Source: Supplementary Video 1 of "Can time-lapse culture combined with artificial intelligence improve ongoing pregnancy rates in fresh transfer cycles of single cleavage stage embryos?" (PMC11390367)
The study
A retrospective analysis of human IVF/ICSI cycles in which embryos were cultured in an EmbryoScope+ time-lapse incubator (37°C, 6% CO2, 5% O2) and scored from their image sequences by an automated AI model (iDAScore V2.0). The authors compare these scores with conventional day 3 morphological grading.

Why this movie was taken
To follow individual embryos that embryologists had given similar quality grades on day 3. Six embryos are shown in a 3 by 2 grid: Wells 2, 5 and 6 on top, Wells 9, 10 and 13 below. Images are greyscale, with no fluorescent marker described. The well number is printed at the lower left of each panel and the time after fertilization at the lower right, from 6.8 h to 117.8 h. Distinct images are roughly 20 min apart, estimated from the clock and frame count. No scale bar. Whether these eggs were fertilized by IVF or ICSI is not stated.

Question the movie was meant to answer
How does each of the six embryos develop over the culture period, and how do they compare with one another?

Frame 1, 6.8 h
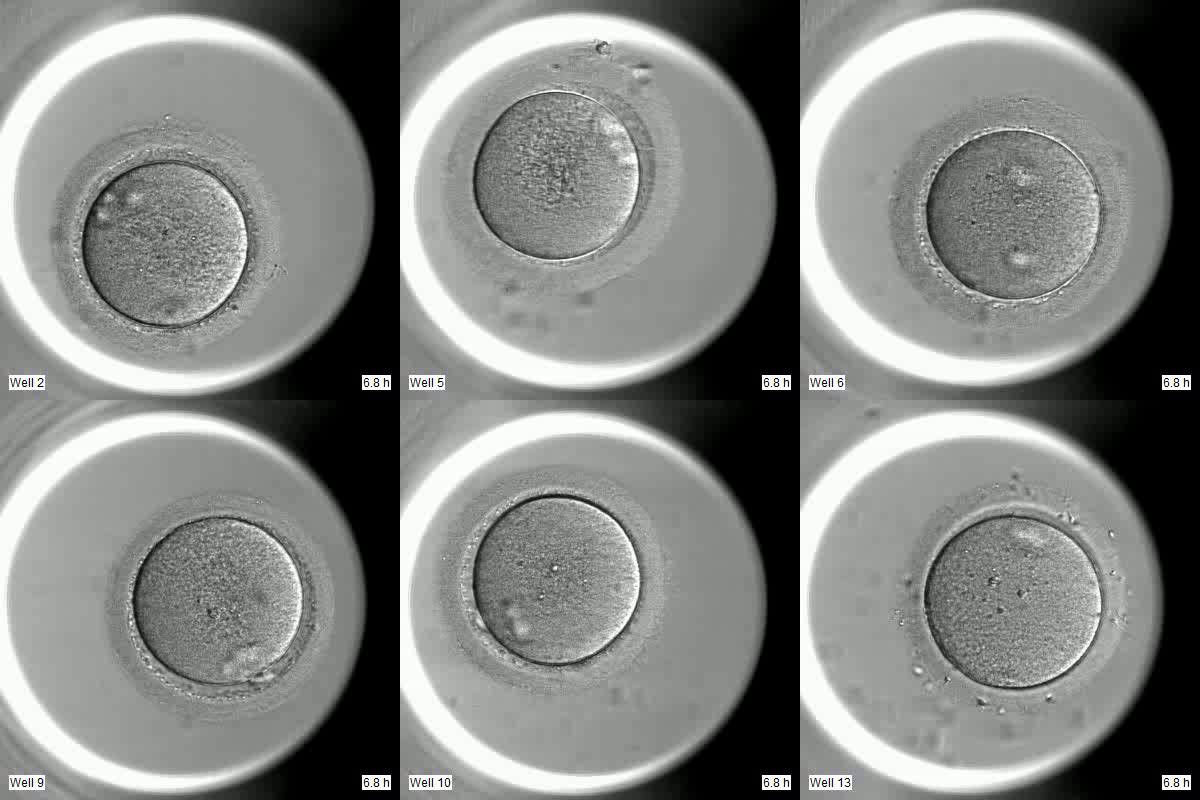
Each well holds a single human egg in its first hours after fertilization, still one undivided cell enclosed by the zona pellucida, the thick glycoprotein coat that holds the early cleaving cells together. In human eggs generally, the sperm sets off calcium oscillations that restart meiosis; the egg extrudes a second polar body, and maternal and paternal chromosomes are packaged into two pronuclei. Maternal RNA and protein, with centrioles brought by the sperm, then drive the first cleavages. The embryo's own genome takes over mainly around the four- to eight-cell stage, before compaction and blastocyst formation by about day 5. The movie asks how far six embryos that look similar on day 3 differ in the timing and quality of these steps.

At 6.8 h all six cells are round, with finely granular cytoplasm and no cleavage furrow. No pair of sharply outlined pronuclei is clear in any of them, which fits a stage at or just before pronuclear formation, though pronuclei outside the focal plane could be missed. The soft bright patches, near the margin in most eggs and further in for Well 6, are probably polar bodies out of focus, so I would not count them. Fertilization therefore cannot be confirmed from this frame alone, and nothing yet separates the six in developmental stage.

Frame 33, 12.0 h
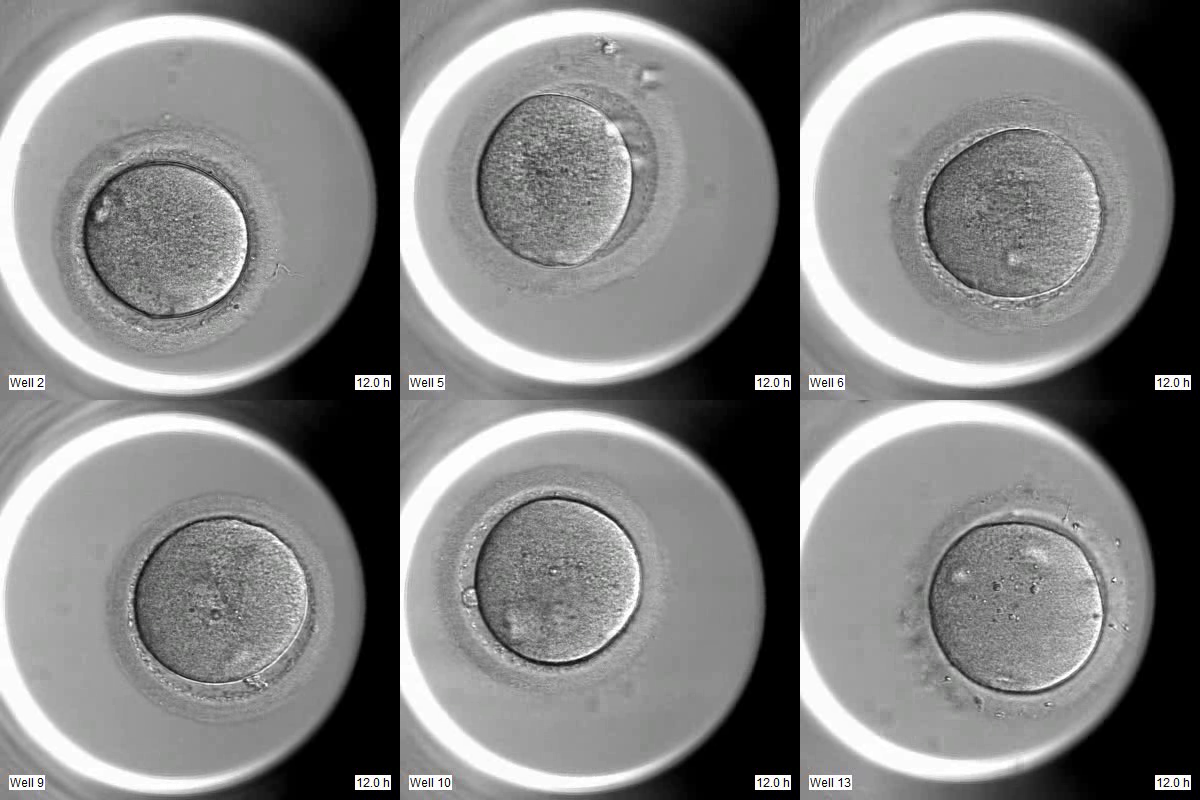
All six eggs remain undivided, but their cortex and cytoplasm are reorganizing, as expected between meiotic exit and the first mitosis. Well 5 changes most: the cell goes from round to oval and draws away from the zona on the side where its probable polar bodies lie, widening the perivitelline space. The gradual change fits actomyosin tension in the cortex, perhaps with slight fluid loss. Wells 2 and 6 also lose some of their roundness.

In Well 13 a second pale patch appears near the margin between 10.1 and 11.3 h and persists. It could be a late second polar body, but an existing body moving into focus is equally possible. A small rounded body also becomes distinct beside the cell in Well 10 by 9.7 h, either a polar body or a fragment.

Well 9 is probably assembling two pronuclei. From about 10.7 h two separate paler zones clear in its cytoplasm, beside a coarse granule that was already there, as organelles are displaced. Their outlines are not yet sharp, and no other well shows a comparable pair, so fertilization is likely in Well 9 but still unconfirmed elsewhere.

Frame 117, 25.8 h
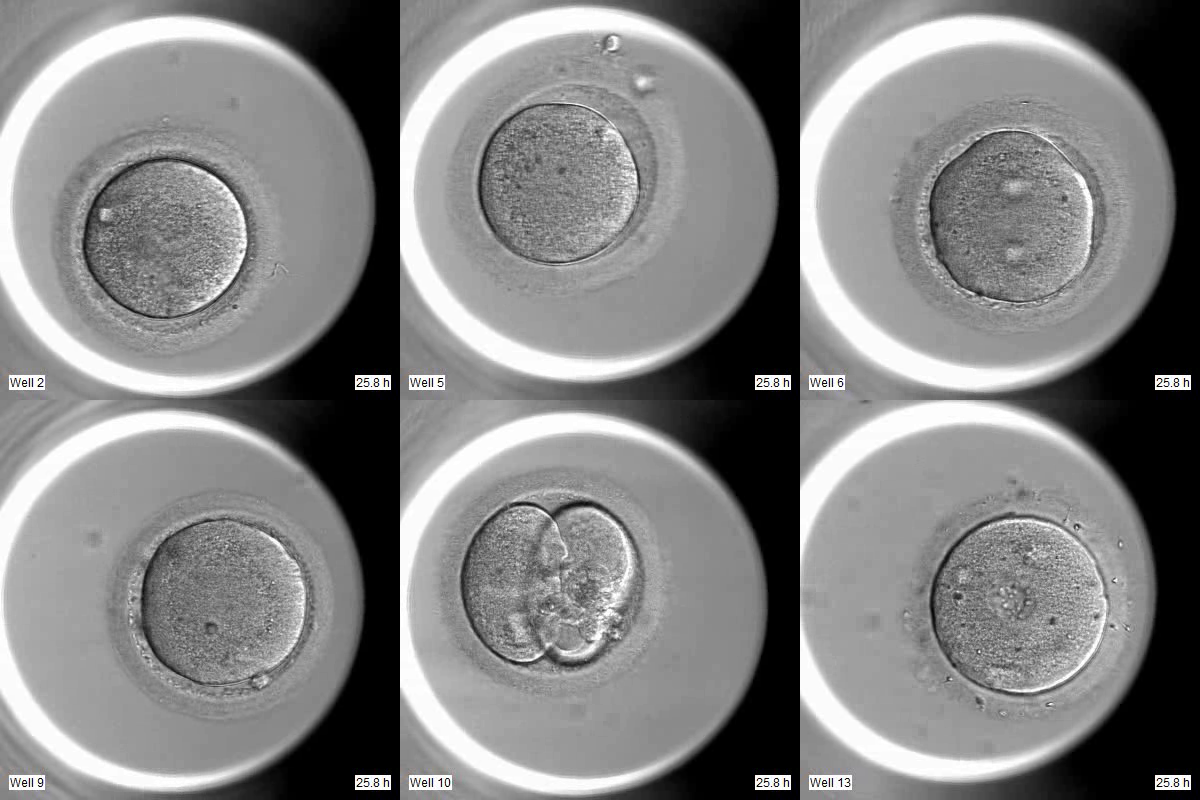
The zygotes are leaving the pronuclear stage, and Well 10 is first through mitosis. From about 13-14 h its cytoplasm holds a round, clear pronuclear area with dark nucleolar precursor bodies. This area is gone by 22.5 h, as expected when mitotic kinase activity (CDK1) dismantles the nuclear envelopes, and by 25.2 h the cell has cleaved in two. Small blebs or fragments lie along the cleavage plane and beside one daughter, probably cytoplasm pinched off by an unstable cortex.

Well 9 brings two pronuclei together, outlined side by side by 21.8 h with nucleolar bodies along their contact, which is good evidence of normal fertilization. Both are gone at 25.4 h. The pronuclear zones of Well 6 go by 25.2 h and that of Well 5 by 25.4 h, so three more embryos are entering mitosis. Wells 2 and 13 each still keep a pronucleus with nucleolar bodies, so they lag.

Well 5 stays oval until 25.2 h and rounds up as its pronuclear area vanishes, which fits mitotic cortical stiffening, so its earlier deformation was reversible. Well 6's cortex turns angular and pulls from the zona. Pronuclear areas support activation in all six, but I can count two confidently only in Well 9.

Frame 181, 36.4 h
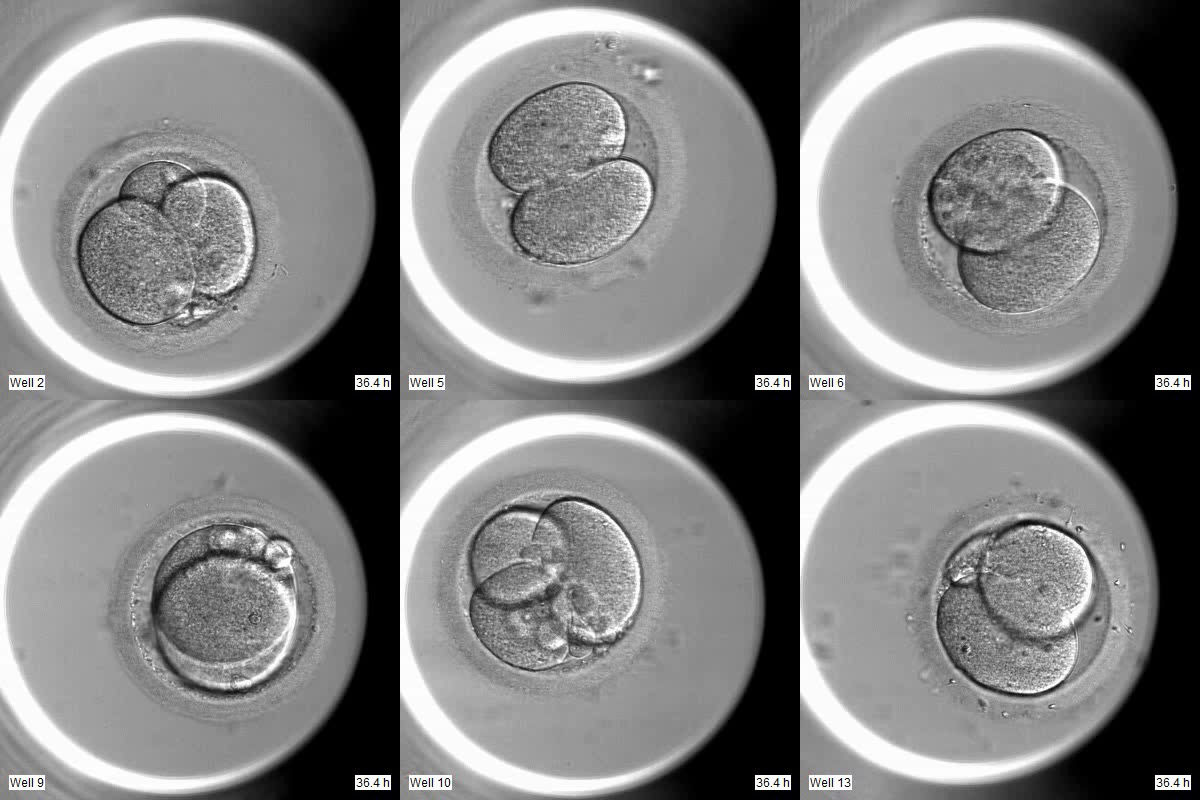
The other five zygotes complete their first cleavage, and Well 10 begins its second. Well 6 has divided by 27.5 h, Wells 5 and 9 by 28.1 h, Well 13 by 30.6 h and Well 2 by 31.8 h. Well 13's pronucleus persists to 27.7 h and is gone at 28.1 h; Well 2's persists to 28.3 h and is gone at 28.7 h. Every embryo cleaves within roughly 2.3-3 h of losing its pronuclei, so mitosis runs at a similar pace in all, and the six-hour spread arises earlier, in the length of the pronuclear stage.

Well 5 becomes pear-shaped, then lobed and ruffled, before settling into two smooth cells by 31.2 h. The contractile ring and surrounding cortex probably pull unevenly, then relax. Well 9's daughters lie over one another; fragments and a new rounded body gather on the side away from the original probable polar body, so cleavage probably shed them.

Well 2 furrows at 31.4 h and already has two large cells plus a smaller rounded body at 31.8 h. This could be a large fragment or a blastomere from an unequal three-way cleavage, possibly through a multipolar spindle.

Well 10 stays two-celled through 36.0 h; by 36.4 h one daughter has divided, giving three cells with fragments between them. Sister cells commonly divide asynchronously.

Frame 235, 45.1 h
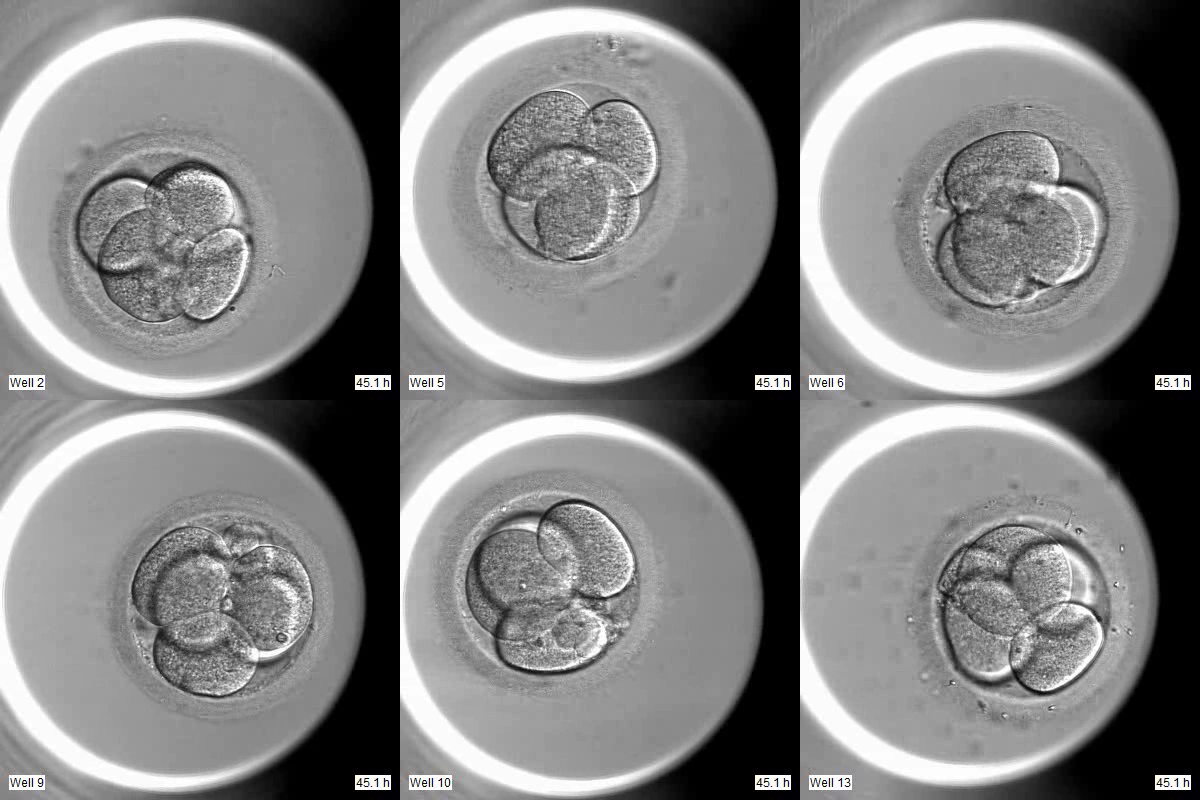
The embryos complete their second round of cleavage, splitting the same cytoplasm into smaller blastomeres without growth. Well 10 reaches about four cells by 37.4 h and then pauses through 45.1 h, as expected for the next interphase. Well 5 goes from two cells to about four between 38.1 and 38.7 h, so its sister cells divide nearly together. Well 9 is furrowing at 39.3 h and has about four cells by 41.0 h. Wells 6 and 13 follow between 39.7 and 42.0 h. Well 6, among the earlier first dividers, spends roughly 12 h at two cells against about 10 h for Well 13, which therefore catches up.

Well 2 is last again: one large cell has divided by 43.3 h and the other by 43.9 h, leaving five bodies. The smaller body from the first cleavage is the fifth. It is 0.4-0.5 of the zygote's diameter, so roughly 50 µm if the zygote is of usual size. In other human embryos, DNA-free fragments are nearly all under 45 µm on day 2 (PMC11092204), so a small blastomere is the likelier reading.

Overlapping cells in Wells 5 and 9 suggest tetrahedral packing, probably from crossed cleavage planes. Fragments look fewer in Well 10, through resorption or simply concealment.

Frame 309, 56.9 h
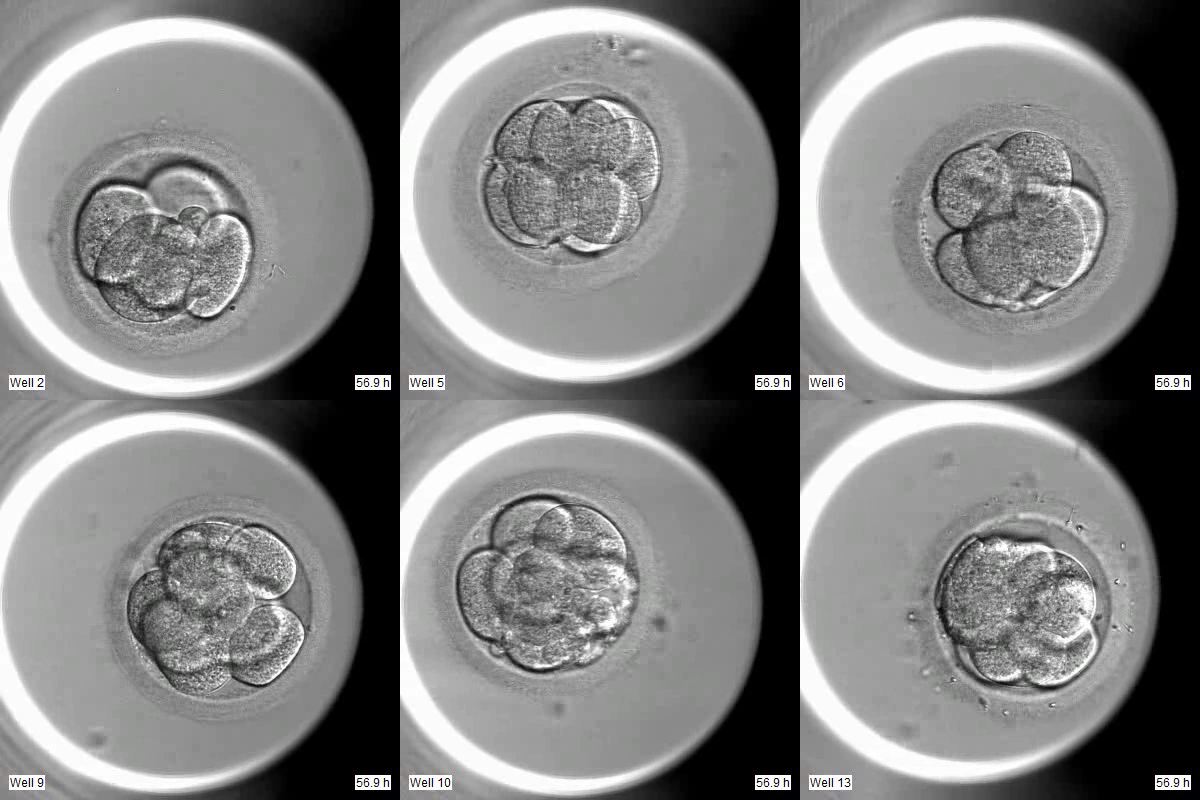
The blastomeres hold a long interphase at about four cells, then enter the third cleavage in an order that now separates the embryos. In human embryos generally, major genome activation falls around this four- to eight-cell transition; these images cannot show transcription.

Well 10 starts first, at about 50 h. By 52.0 h it has a ruffled, blebbing margin on one side, still present at 56.9 h, so cortical instability and probably fragmentation have returned. Well 5 begins by about 51.4 h and has about eight even cells by 55.0 h, so its sisters divide closely together, with little fragmentation.

Well 9 begins by 54.4 h and has divided its last large cell by 56.1 h. In Well 2, the smaller body from the first cleavage deforms at 54.4 h; by 55.2 h a pale cell, a second granular cell and a small round fragment lie in its place. It has probably divided, which supports calling it a blastomere, though some of the change could be cells sliding out of focus.

Well 13 reshuffles its cells from 52.6 h but first clearly divides at about 56 h; its uneven outline at 56.9 h suggests division is unfinished. Well 6 is last, with one cell divided at 56.9 h, giving about five.

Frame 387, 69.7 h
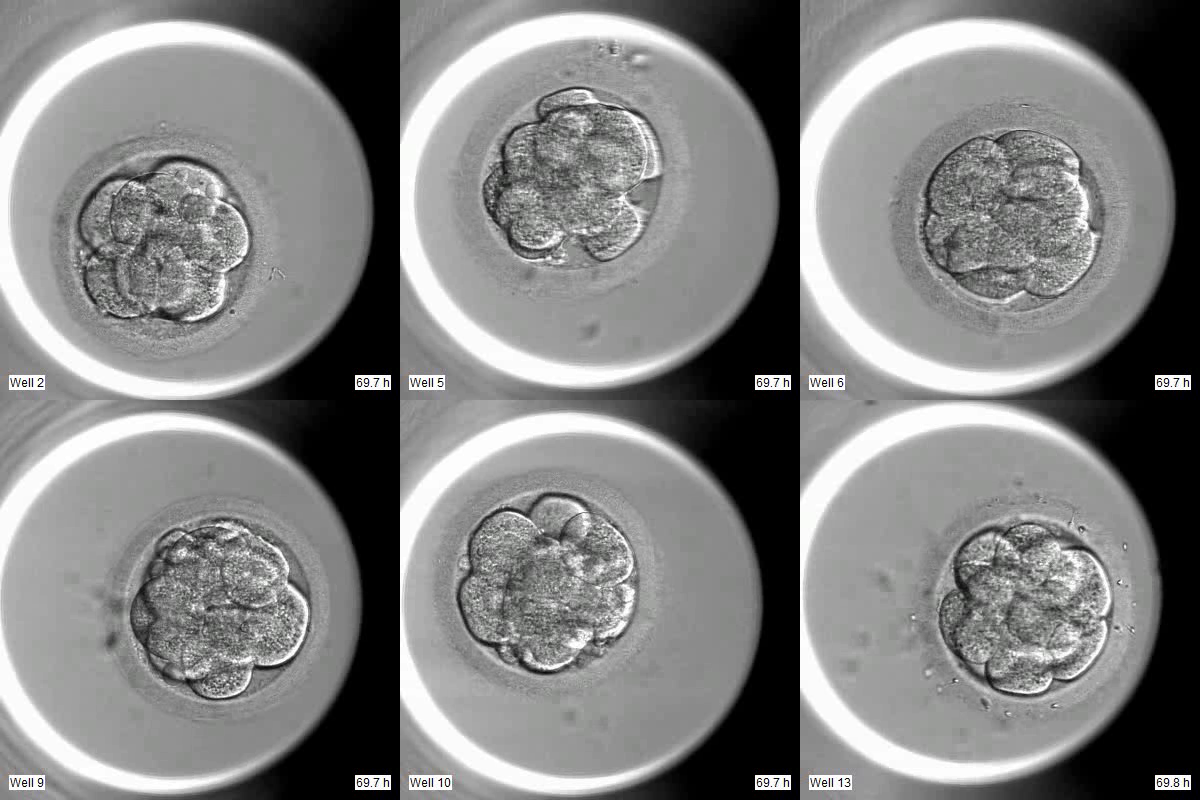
The embryos finish the third cleavage and mostly settle at around eight cells, so they converge near the usual day 3 grading time despite different routes. Counts are approximate because cells overlap.

Well 5 holds its eight-cell state through 65.5 h, then becomes uneven from about 66.6 h, with smaller cells and gaps beneath the zona by 69.7 h. It has probably entered the fourth cleavage, as mitotic rounding loosens contacts. Well 13 settles into smooth, rounded cells by 61.3 h and shows more, smaller cells after 67.4 h, so it may be following.

The slower embryos catch up. Well 6 stays near five cells until 61.5 h and adds cells from 62.2 h, but one large cell divides only at about 68 h. Well 2 adds cells in clear steps, one blastomere dividing at 59.6 h and another at 63.8 h.

Well 10's ruffled margin largely smooths by 63.6 h, so much of what I called probable fragmentation was likely reversible blebbing, although a few small fragments stay in the clefts. Cell borders soften in Wells 6 and 9 at 69.7 h, perhaps early E-cadherin-based adhesion, but overlap could look similar; no embryo is clearly compacted.

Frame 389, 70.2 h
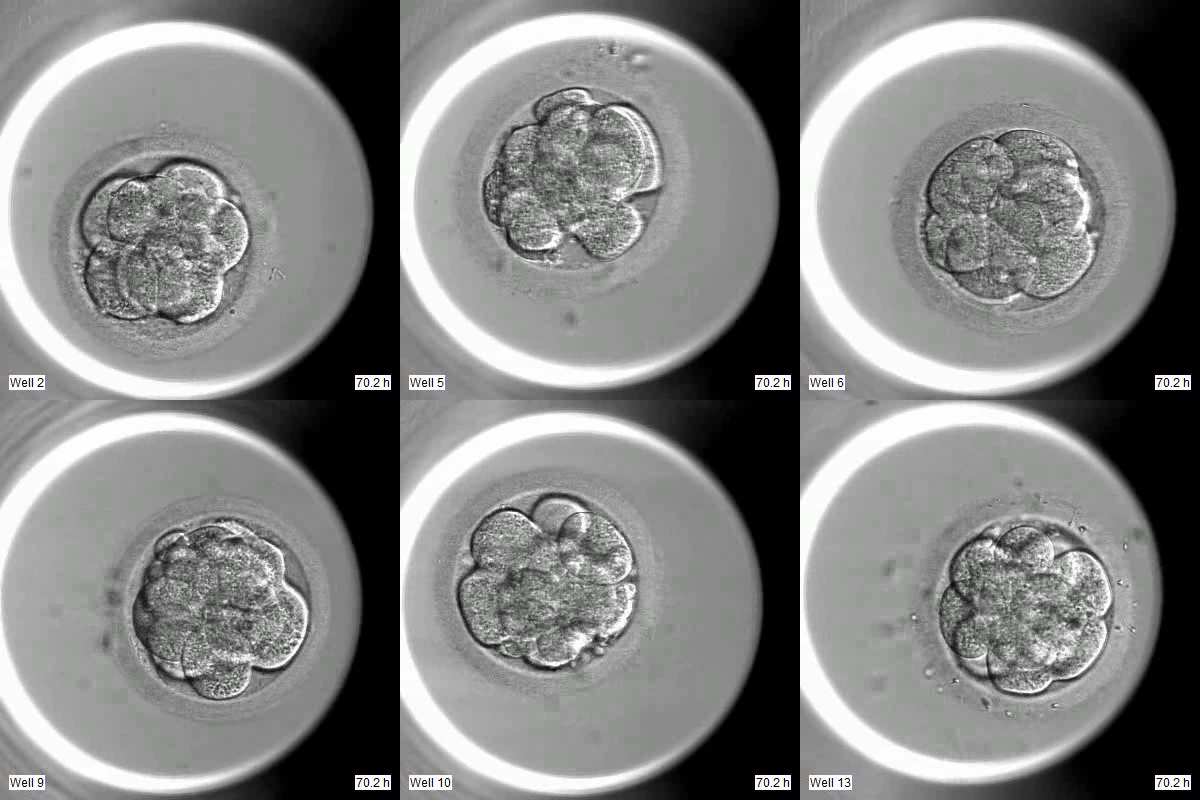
The embryos remain uncompacted, and their blastomeres still reshape and shift against one another, as expected while cell-cell adhesion is weak. Well 13 changes most in this half hour. The cell with a line across it at its margin is replaced by smoother, smaller outlines, and a neighbouring cell now bulges as a distinct sphere. This strengthens the case that Well 13 is in its fourth cleavage, though cells sliding over one another could contribute, and I see no complete furrowing sequence.

Well 5's cells also look rounder and more separate, with the space beneath the zona still open, which fits continuing or just-finished divisions. Well 10 moves its paler marginal cell partly behind a neighbour without a clear division, and Well 2 hardly changes.

In Well 6, several cell borders are sharper again, so the softening I tentatively linked to early adhesion was probably overlap or focus. Well 9's protruding cell likewise shows a clearer outline, so compaction is not yet established there either.

